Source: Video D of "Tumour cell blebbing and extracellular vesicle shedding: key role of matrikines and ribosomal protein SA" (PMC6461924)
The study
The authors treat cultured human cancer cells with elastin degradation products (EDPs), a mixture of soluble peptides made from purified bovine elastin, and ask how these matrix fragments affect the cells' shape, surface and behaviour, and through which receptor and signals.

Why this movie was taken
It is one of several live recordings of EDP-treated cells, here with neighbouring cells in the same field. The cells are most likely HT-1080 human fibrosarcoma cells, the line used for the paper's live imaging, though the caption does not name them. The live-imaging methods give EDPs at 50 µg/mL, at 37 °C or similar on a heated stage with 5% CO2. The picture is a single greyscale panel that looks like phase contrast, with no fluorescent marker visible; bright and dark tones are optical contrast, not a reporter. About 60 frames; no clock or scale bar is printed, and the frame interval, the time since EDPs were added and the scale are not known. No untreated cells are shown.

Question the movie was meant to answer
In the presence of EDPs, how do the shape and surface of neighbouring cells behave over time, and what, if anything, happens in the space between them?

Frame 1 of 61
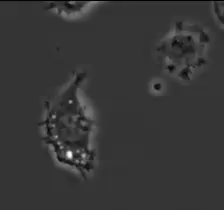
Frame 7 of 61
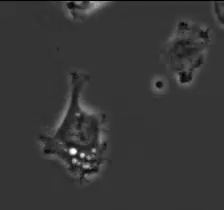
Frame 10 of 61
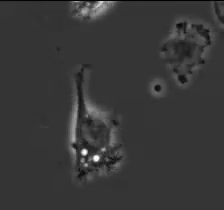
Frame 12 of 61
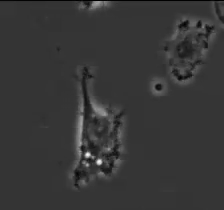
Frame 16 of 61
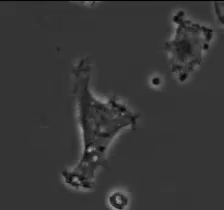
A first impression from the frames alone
Large bright vesicles appear, shrink and reappear roughly in step with how compact the cell is. Seen: the central cell carries large bright granules while fairly compact (frames 1-12). They become small and dim as it stretches into a spindle (16-30). Two large ones are present after it gathers up (38-42), they shrink or dim as it arcs out (47-52), and one very bright vesicle grows after the tail is lost (57-61). The notes treat these as separate vesicle or fusion events; the repeated coupling to shape was not described. Established: membrane tension and cell volume can affect macropinocytosis and vacuole size in other cells. Inference: retraction may free surplus membrane that is taken up as vacuoles, and stretching may consume or deflate them. Exceptions: the freshly recoiled cell in frame 54 has only small granules, and the neighbour keeps bright vesicles while tapered (54-61). Cell thickness and focus could mimic the effect.

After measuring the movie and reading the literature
Bright droplets shrink; link to shape unproven
In this movie five of six tracked bright droplets shrink within minutes, as swallowed fluid droplets are known to do, but what they are was not tested, and whether their size really follows the cell's stretching cannot be decided from two cells.

The central cell carries bright vesicles whose size changes strongly. The first reader's order is right: large early, small in the spindle, larger after gathering up, smaller when arched, very large at the end, with one exception at frames 54-56. Whether shape drives this cannot be told.

What cannot be tested comes first. No dye, z-stack, tension probe or untreated phase-contrast movie exists here, so identity, mechanism and any effect of elastin peptides are open. A position test that ordinary macropinocytosis would have passed did not support it: only one of five vesicles was first tracked unusually close to ruffles, and three drifted nearer the cell edge rather than inward. The ruffle detector is noisy, so this is weak evidence, but I no longer claim a ruffle origin.

Evidence on shape is mixed. Of six vesicles tracked in two cells, five shrink and one grows. All five, making three separate episodes, shrank while their cell lengthened overall. That favours the first reader. Against it, the whole-movie correlation with area (-0.50) is matched by 13% of time shifts, and frame-to-frame changes are unrelated. With one size measure, vesicles shrank at least as fast in steps when cell area fell (mean log change -0.224, n=11) as when it rose (-0.140, n=34). The neighbour's vesicles grew while that cell lengthened, and the last central vesicle doubled while cell area rose.

The simplest reading is still that these are large fluid endosomes, probably macropinosomes, shrinking on their own clock. Supplementary Fig 4 stamps this sequence every 110 s and Methods give about 22 s per stack for spinning-disk work, so I infer about 22 s per frame and halving in one to two minutes. Bright droplets taken in by ruffling tumour cells were filmed in the 1930s, and shrinkage appears general; it has been measured in HT-1080. Stretch followed by relaxation can induce macropinosomes in myotubes, so a tension effect is possible but not shown.

Focus drift is unlikely for frames 10-24, since a background speck stays visible, but vesicles leaving focus individually are not excluded, and saturation makes large sizes approximate. Video C was viewed without tracking, Video 3 is spoiled by halo glare, and Video A shows only surfaces.

The paper does not mention these vesicles. What remains new is a coincidence of three episodes in two cells, not a demonstrated coupling.

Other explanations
1) Stretching deflates vesicles and retraction feeds them (first reader). For: 3 of 3 shrinking episodes during net elongation, two central-cell growth episodes while compact. Against: no step-level link, faster rather than slower shrinkage in contracting steps, frames 54-56 compact with small granules, neighbour vesicles growing while it lengthened. The tension and membrane-reuse mechanism is wholly untested. About 15%.
2) Optics (thickness, focus, halo). For: phase contrast, saturation, no z-stack. Against: thresholded area falls with brightness, and vesicles of different brightness coexist in a frame. About 13%.
3) Fixed-size lipid droplets. Against: 4- to 8-fold area loss for V1, V2, V3 and Nm. About 4%.
4) Swallowed shed extracellular vesicles. The drifting particle is phase-dark and bright vesicles were present from frame 1. About 3%.

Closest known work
PMC6304743 (opened), nearest: Lewis's 1930s films of ruffling macrophages and tumour cells taking in bright droplets, and shrinkage as an apparently universal step of macropinosome maturation. Same: bright droplets that shrink. Differs: inward movement, reported there, was not found here; no EDPs.
PMC9203271 (opened): measured macropinosome shrinkage in macrophages and, after EGF, in HT-1080. Differs: dextran labelled, different stimulus.
PMC6518962 (opened): stretch then relaxation, or osmotic tension change, induces macropinosomes in myotubes; precedent for rival 1, not its test.
PMC9012786 (opened): EGF ruffles and macropinocytosis in A431 cells; no shape link.
PMC6169148 and PMC4900667: search openings only.
Left as new: only the unproven coincidence with spontaneous elongation in two EDP-treated cells.

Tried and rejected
Withdrawn: that vesicles demonstrably form behind ruffles and move inward (a check did not support it). First segmentation counted halo as granules, discarded. Video C blob counts and the Video 3 correlation (rho about -0.37, the same sign as the claim) not used because halo and bleb gaps trigger the detector. Uncorrected Spearman p values not used, as the series is autocorrelated.

